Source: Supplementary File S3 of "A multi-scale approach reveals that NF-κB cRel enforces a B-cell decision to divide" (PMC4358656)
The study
The authors purify naïve B cells from mouse spleen, stimulate them in culture with CpG, a TLR9 agonist, and follow single cells and their descendants by time-lapse microscopy. They compare stimulus doses, cells lacking the NF-κB protein cRel, and rapamycin treatment, and build a computer model of the population.

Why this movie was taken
It is the low-dose condition, wild-type B cells with 10 nM CpG (the standard dose is 250 nM). It is a single phase-contrast field in a 1,536-well plate microwell, 10× objective, 37°C, 10% CO2. There is no fluorescent marker: coloured outlines and marks are overlays from semi-automated tracking software, and the text does not say what each colour means. Debris and cells entering the field late were also tracked, but left out of the analysis. Images were taken every minute for 6 days; the interval between movie frames is not stated, and no clock or scale bar is visible in the frames shown.

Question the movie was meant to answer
How do individual B cells grow, divide or die under a low stimulus dose, and how does cell number change over time?

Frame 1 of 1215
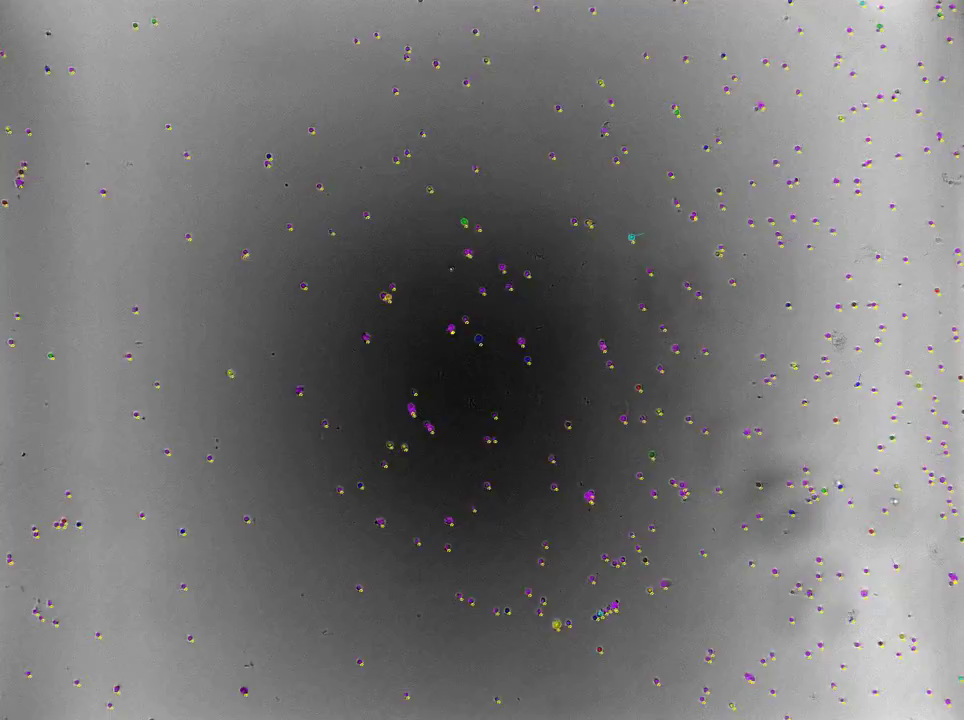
These are naïve B cells from mouse spleen, resting lymphocytes that have left the cell cycle and carry little cytoplasm. Taken out of the spleen, they lose survival support such as BAFF, and from other work many would die within a few days unless stimulated. CpG DNA can rescue them: once internalised, it binds TLR9 in endosomes and signals through MyD88 to activate NF-κB. RelA- and cRel-containing dimers then induce survival proteins such as Bcl-xL, while cRel, Myc and mTORC1 promote the growth in mass that precedes division. Each cell may therefore die or grow and divide, and its descendants face the same choice. At 10 nM CpG, 25-fold below the standard dose, the experiment asks how weak signalling shifts that balance; probably fewer cells will commit to growth.

The population still looks essentially unexpanded. Several hundred tracked objects, some possibly debris, lie scattered across the well floor, mostly as small, round, single bodies consistent with quiescent lymphocytes. A few larger outlines and tight groups could be bigger cells or neighbours that settled together, so they are not evidence of division. A single frame cannot show which cells have sensed CpG, or which are already dying.

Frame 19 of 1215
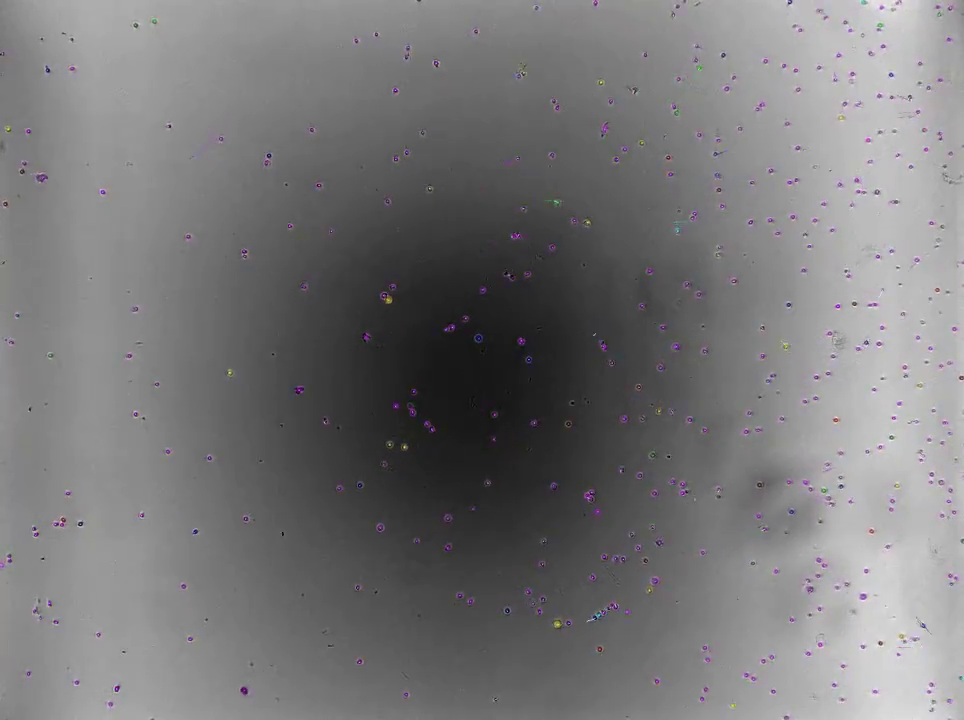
The B cells are still in the lag before any visible commitment. Most remain small, round and close to where they settled, with no convincing growth or division. If the movie's 1,215 frames span the six days evenly, only about two hours have passed. From other work, TLR9 can activate NF-κB within this time, but building enough mass for a first division usually takes a day or more. Early signalling may therefore be under way without showing in phase contrast.

A minority of cells change position while their neighbours stay put, including two singles and a close pair above the well centre. This could be amoeboid crawling powered by actin and myosin, but several move the same way, so drift of loosely attached cells is not excluded. Some tight groups loosen or rearrange, fitting neighbours that settled together. Unoutlined dark specks could be dead cells or debris, so they do not establish new deaths. The larger outlines noted earlier were partly start-of-track overlay, not bigger cells.

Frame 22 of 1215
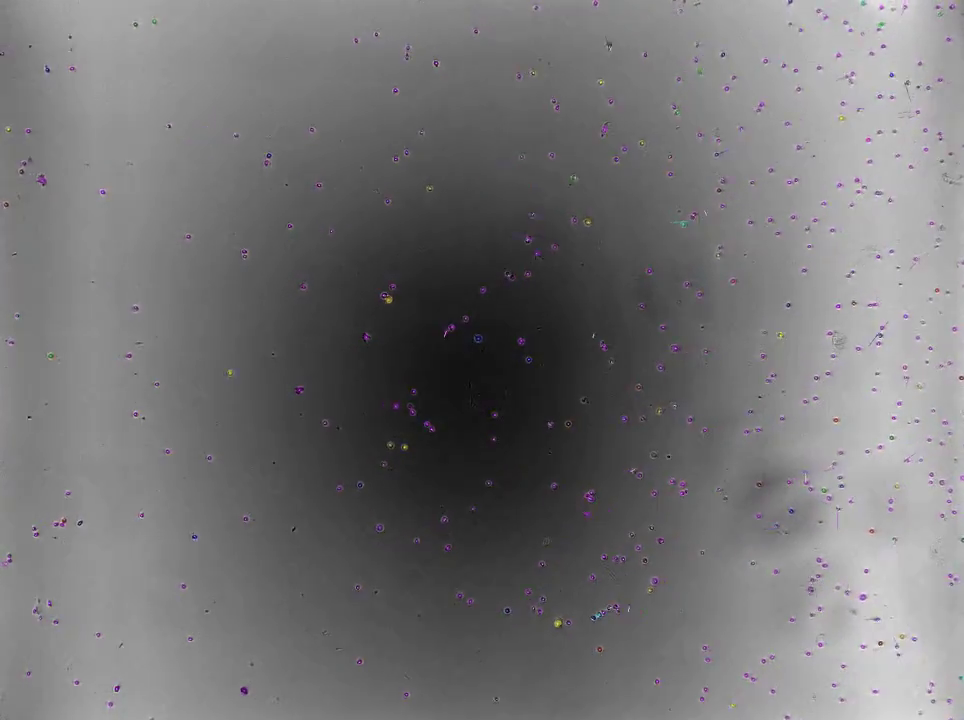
The B cells are still in the pre-growth lag. About 20 minutes would have passed if the frames span the six days evenly, too little for a resting lymphocyte to gain visible mass, and none convincingly enlarges, divides or dies. Any NF-κB activation by TLR9 would still be invisible in phase contrast.

The change is in position. The close pair above the well centre shifts and separates into two round cells, most simply two neighbours losing contact, not a division. Other scattered cells, above and below the centre, also move, while cells beside them hold their place. Their paths differ in slope but share a bias toward the more crowded side of the well. That bias tilts my earlier crawling-or-drift question toward weakly attached cells being carried by fluid, probably by slow convection in the microwell. Active crawling could still contribute, since paths diverge, but this motility says nothing yet about which cells have responded to CpG.

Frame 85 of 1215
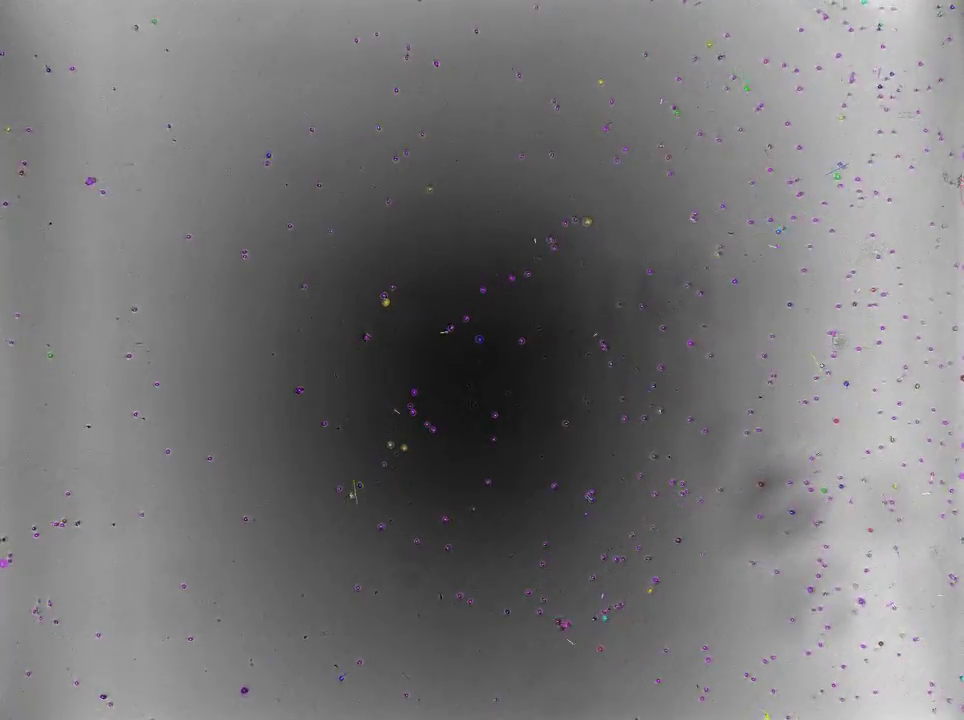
The B cells show no growth yet; instead, most of the small ones are losing volume. Over about seven hours, bringing the total to roughly ten if the frames are evenly spaced, the typical stationary body shrinks by a little over a tenth in diameter, or about a third in volume. The bodies shrink at different times, which argues against focus alone. From other work, persistent shrinkage is a hallmark of apoptosis (PMC3901126), so many cells cut off from splenic survival signals are probably dying before TLR9 can rescue them. Live cells losing mass would look similar, and phase contrast cannot tell. No division is clear.

Most cells hold their places while a minority travel far. One compact clump advances steadily and intact toward the crowded side, passing a neighbour that barely moves, which fits passive transport of loosely attached cells. One traveller above the centre, however, heads the same way but bends down and then back up, so some crawling or local eddies probably contribute.

Below the centre, one outlined object becomes several small outlines. Fragmentation by apoptosis is possible, but so is a re-drawn clump, so I would not count it as a death or a division.

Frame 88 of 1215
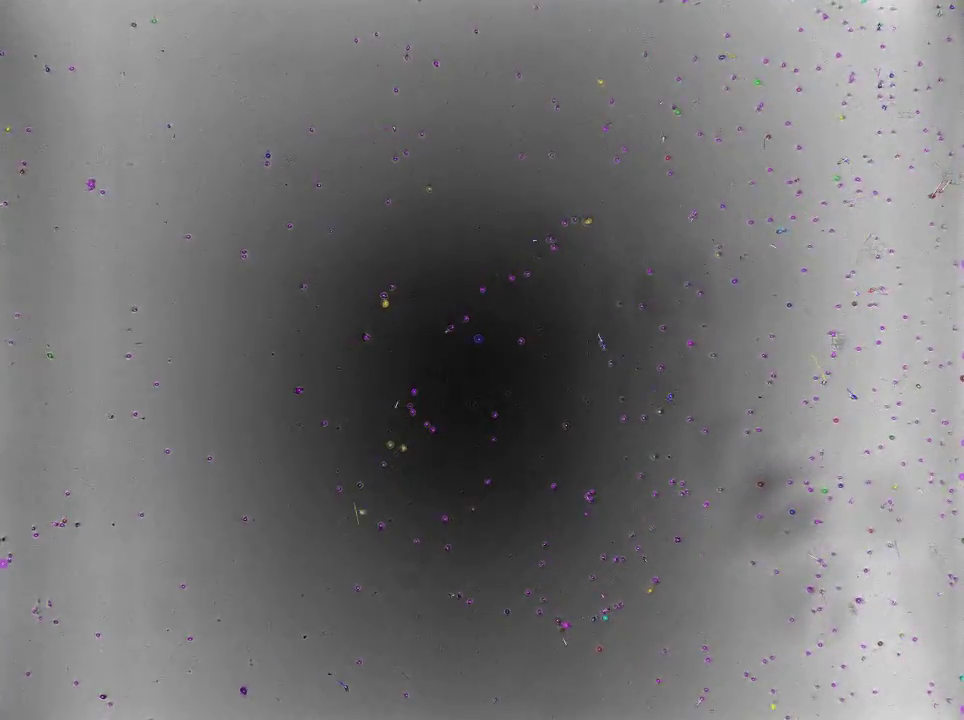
The B cells remain in the lag before growth. About 20 minutes would have passed if the frames are evenly spaced, far less than a resting lymphocyte needs to build visible mass, and I see no convincing enlargement, division or death. Any TLR9 response is probably still confined to signalling, transcription and early biosynthesis, which phase contrast does not report.

Most cells keep their places, including the chain and pair just beside the centre. One cell below and to the side of the centre moves diagonally past a stationary neighbour, and a small dark body farther down drifts until it nearly touches another cell. Both advance toward the crowded side, again fitting transport of loosely attached bodies, though the cell could also be crawling.

In a clump below the centre, several outlines give way to fewer, larger ones without clear change in the bodies beneath. This favours re-drawing over apoptotic fragmentation for such outline changes, so outline counts here should not be read as cell births or deaths.

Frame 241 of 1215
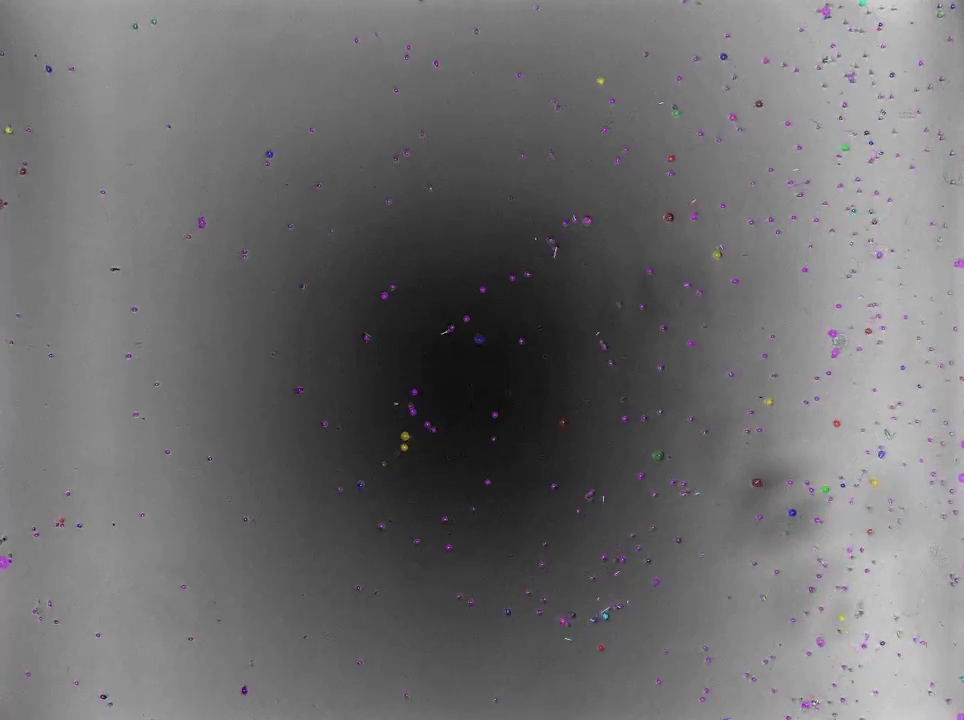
A minority of B cells are leaving quiescence and gaining size, while most have gone the other way and shrunk. If frames are evenly spaced, about 18 hours have passed, bringing the total to about 28. The bodies enlarge beneath their outlines, including the pair beside and below the well centre and several toward the crowded side, and the number of large bodies roughly doubles. This is growth before a first division, probably driven by NF-κB, Myc and mTORC1. The small bodies are now about a fifth narrower than at the start, or about half the volume, and their shrinkage is levelling off. In other B-cell imaging, non-growing cells die while growers are protected and go on to divide (PMC12139899), so the population has probably split into responders and early deaths, although phase contrast cannot confirm death. I see no clear division.

Within that pair, one cell stays put while the other holds beside it for most of the interval, then shifts around it late. Local movement like this favours crawling over bulk flow. Elsewhere, the tracked cell above and beside the centre crosses the well early, then stops, as if it had attached. The compact clump still advances intact, consistent with passive transport.

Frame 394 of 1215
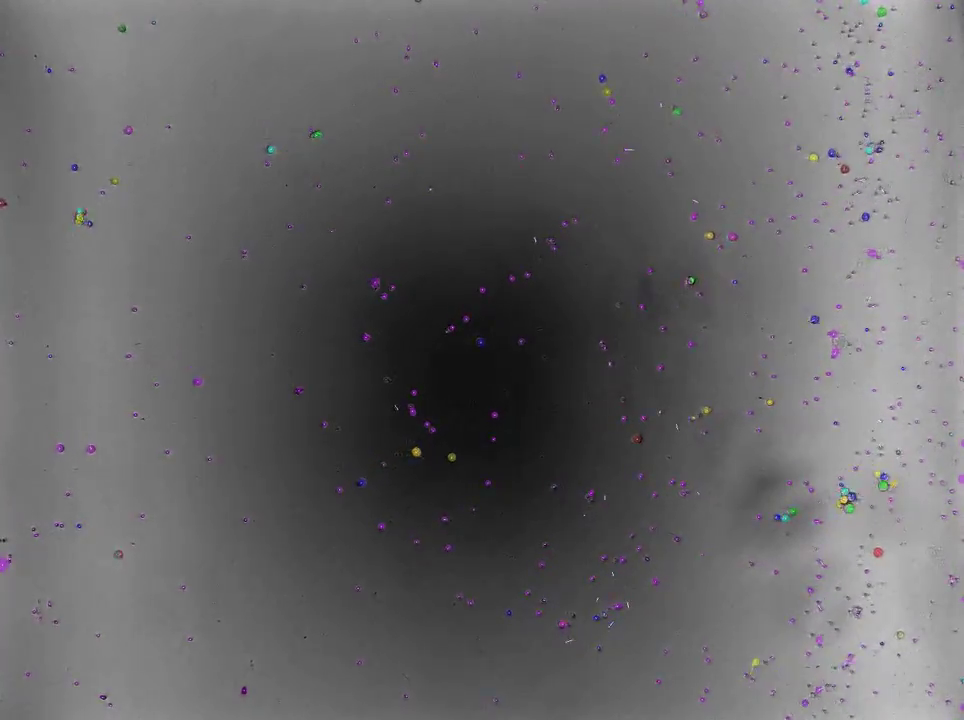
The first divisions now appear: enlarged B cells split and leave offspring. The earliest clear one is on the crowded side at about 34 hours, if frames are evenly spaced. Its daughters crawl up to other large cells, so the tight group there mixes arrivals with births. A large cell near the left edge divides at about 39 hours. Its daughters crawl over to another founder, which divides beside them, then move off and each divide again by about 47 hours. Their second cycle thus takes only about seven hours. A cell near the upper edge gives way to two, and so does the large cell above and left of the centre, at about 44 hours; one of its daughters soon crawls away. I infer divisions from one large body being replaced by two smaller ones, because mitosis itself is not resolved.

A long growth phase followed by quick cycles fits daughters inheriting mass and growth machinery, probably with Myc and cRel still active. Most bodies remain small, so expansion comes from a minority, as weak TLR9 signalling might produce. The pair near the centre separates early but stays two large, undivided cells. I see no clear death. The drifting clump stops beside stationary cells, probably by adhering.

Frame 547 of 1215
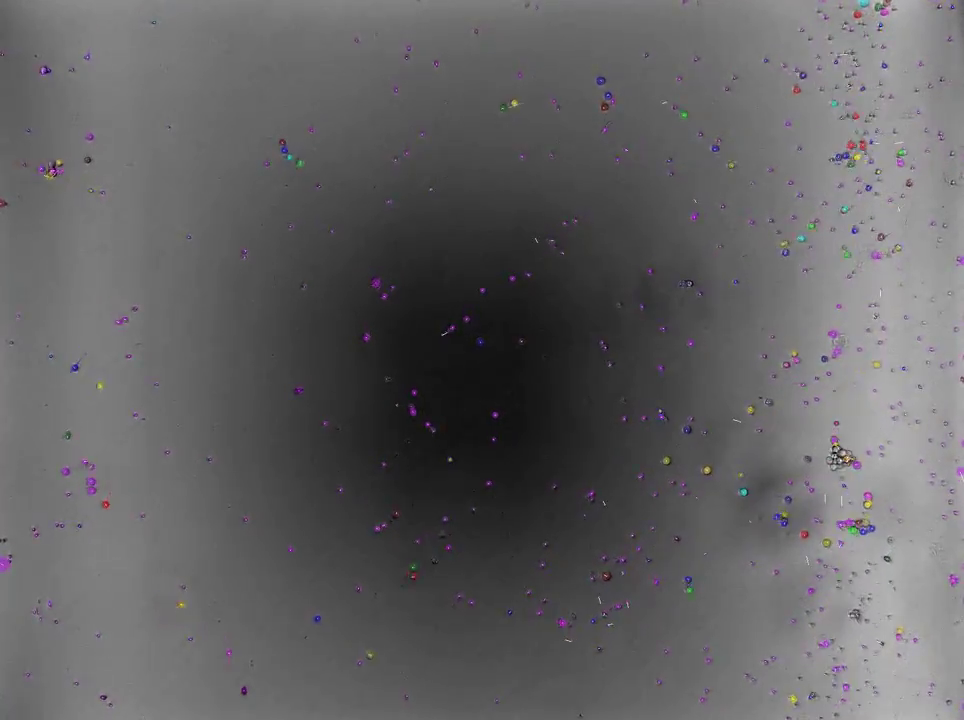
The responding minority is now going through repeated divisions, so clones expand while most bodies remain small. If frames are evenly spaced, it is about 65 hours. The two sisters from above and left of the centre divide again within about an hour of each other, near 53 hours, although they have crawled far apart. This points to an inherited cycle length, not a local cue. The sister that stayed becomes two, then four. One daughter of the wanderer crosses to the upper middle and divides there at the end; the other crosses toward the crowded side. The clump there grows to a dozen or more large cells, though crawling neighbours may have joined. Below and left of the centre, a single cell divides at about 54 hours, and its daughters enlarge, separate and divide roughly nine and eleven hours later. These quick cycles fit daughters inheriting growth machinery and Myc activity.

The large central pair split in fate. One cell crawls away and divides at about 54 hours. The other stays and shrinks to a small body at about 54 to 56 hours, probably dying without dividing. Growth therefore may not guarantee division; weak NF-κB survival signalling is a plausible cause, but unmeasured here.

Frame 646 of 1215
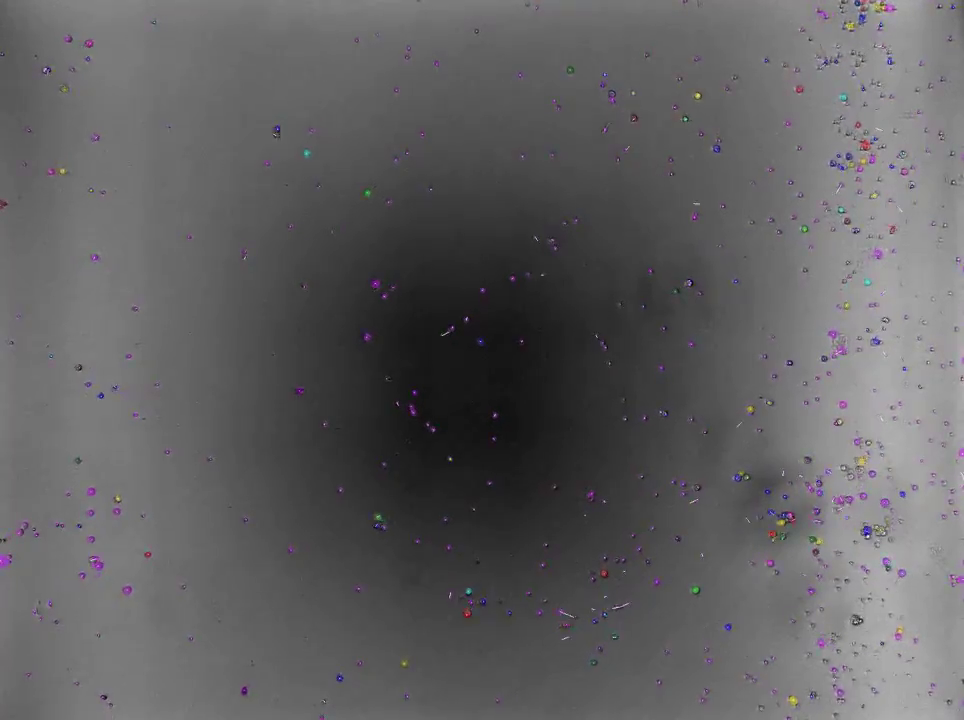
The responding clones are now dispersing as well as dividing, and the number of separate large cells reaches about 100, the most so far. The large clump toward the crowded side loosens over the first several hours into separate large cells, and the group near the left edge breaks up, with its cells spreading up and down. Activated B cells probably crawl apart here, since they leave in different directions; their contacts appear weak and reversible.

Division continues but is staggered between clones. Between the centre and the crowded side, three large single cells each give way to a pair early in the interval, all within about 45 minutes. Two of them are probably sisters, which would fit an inherited cycle length. The group beyond them also grows, by division, arrival or both. By contrast, the clone of four above and left of the centre stays at about four over nearly 12 hours. One member travels toward the centre, pausing along the way. A large cell below and right of the centre also stays put undivided. Longer cycles or exit from cycling are both possible, perhaps as Myc and growth signals decline. Most small bodies remain unchanged, and I see no clear death.

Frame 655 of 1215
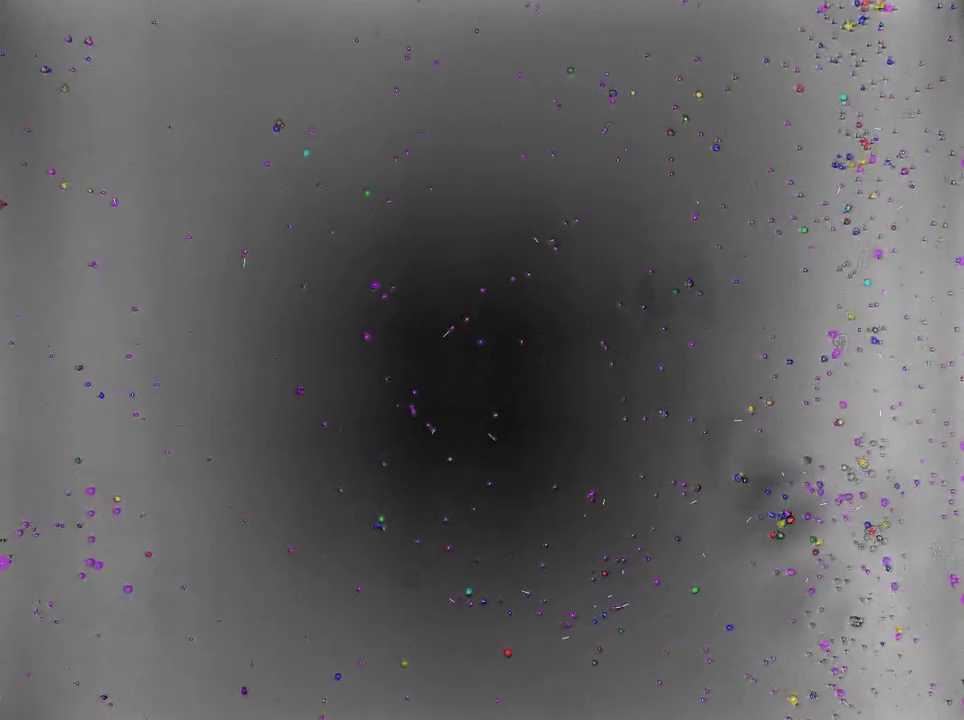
The responding B cells mainly rearrange during this hour or so, bringing the movie to about 78 hours if frames are evenly spaced. Below the centre, a large cell steadily leaves its stationary neighbour, moving toward the crowded side and lower edge; another single cell above and beside the centre travels more slowly the same way. Their shared bias means transport of loosely held cells could contribute, but crawling is plausible because nearby cells hold their places. Near the left edge, two touching cells separate, again suggesting weak contacts.

Within the crowded-side expansion, a compact cluster loosens about midway through the interval and reveals more separate bodies, with new track outlines. One or more divisions are possible, but unpacking of overlapping cells plus relabelling would look the same. The large cell below and right of the centre remains undivided, and most small cells stay unresponsive. I see no clear death; an hour is short relative to a division cycle.

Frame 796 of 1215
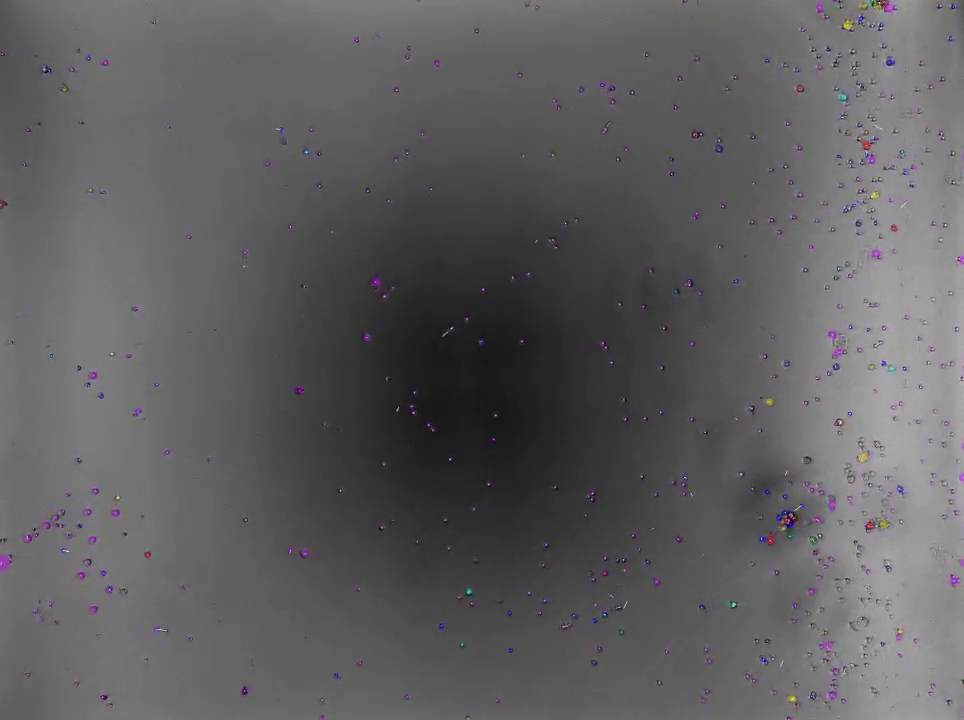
The response is turning from expansion toward attrition. By about 94 hours, if frames are evenly spaced, the number of separate large bodies is well below its earlier peak. Above and left of the centre, a stationary large cell keeps its size for over half the interval, then shrinks to a small body in its place. The clone of four farther left is likewise reduced to small bodies, apart from one member that moves away. Most simply these cells died by apoptosis, perhaps as TLR9-driven NF-κB and Bcl-xL support waned.

Near the lower edge, a large cell shrinks at about 83 to 85 hours and only then moves off as a small ragged body, so it probably died first and was carried away. Below the centre, two touching large cells shift around each other, separate mid-interval and travel toward the crowded side, dwindling until both stop as small bodies. Their last movement therefore need not mean survival. One cell from the left-edge group travels toward the centre late.

Division has not ended. On the crowded side, large cells gather into a tight clump, perhaps through LFA-1/ICAM-1 adhesion, showing that the earlier dispersal was reversible. Within it, at about 89 hours, one large cell gives way to two smaller bodies, and a second may do so within two hours.

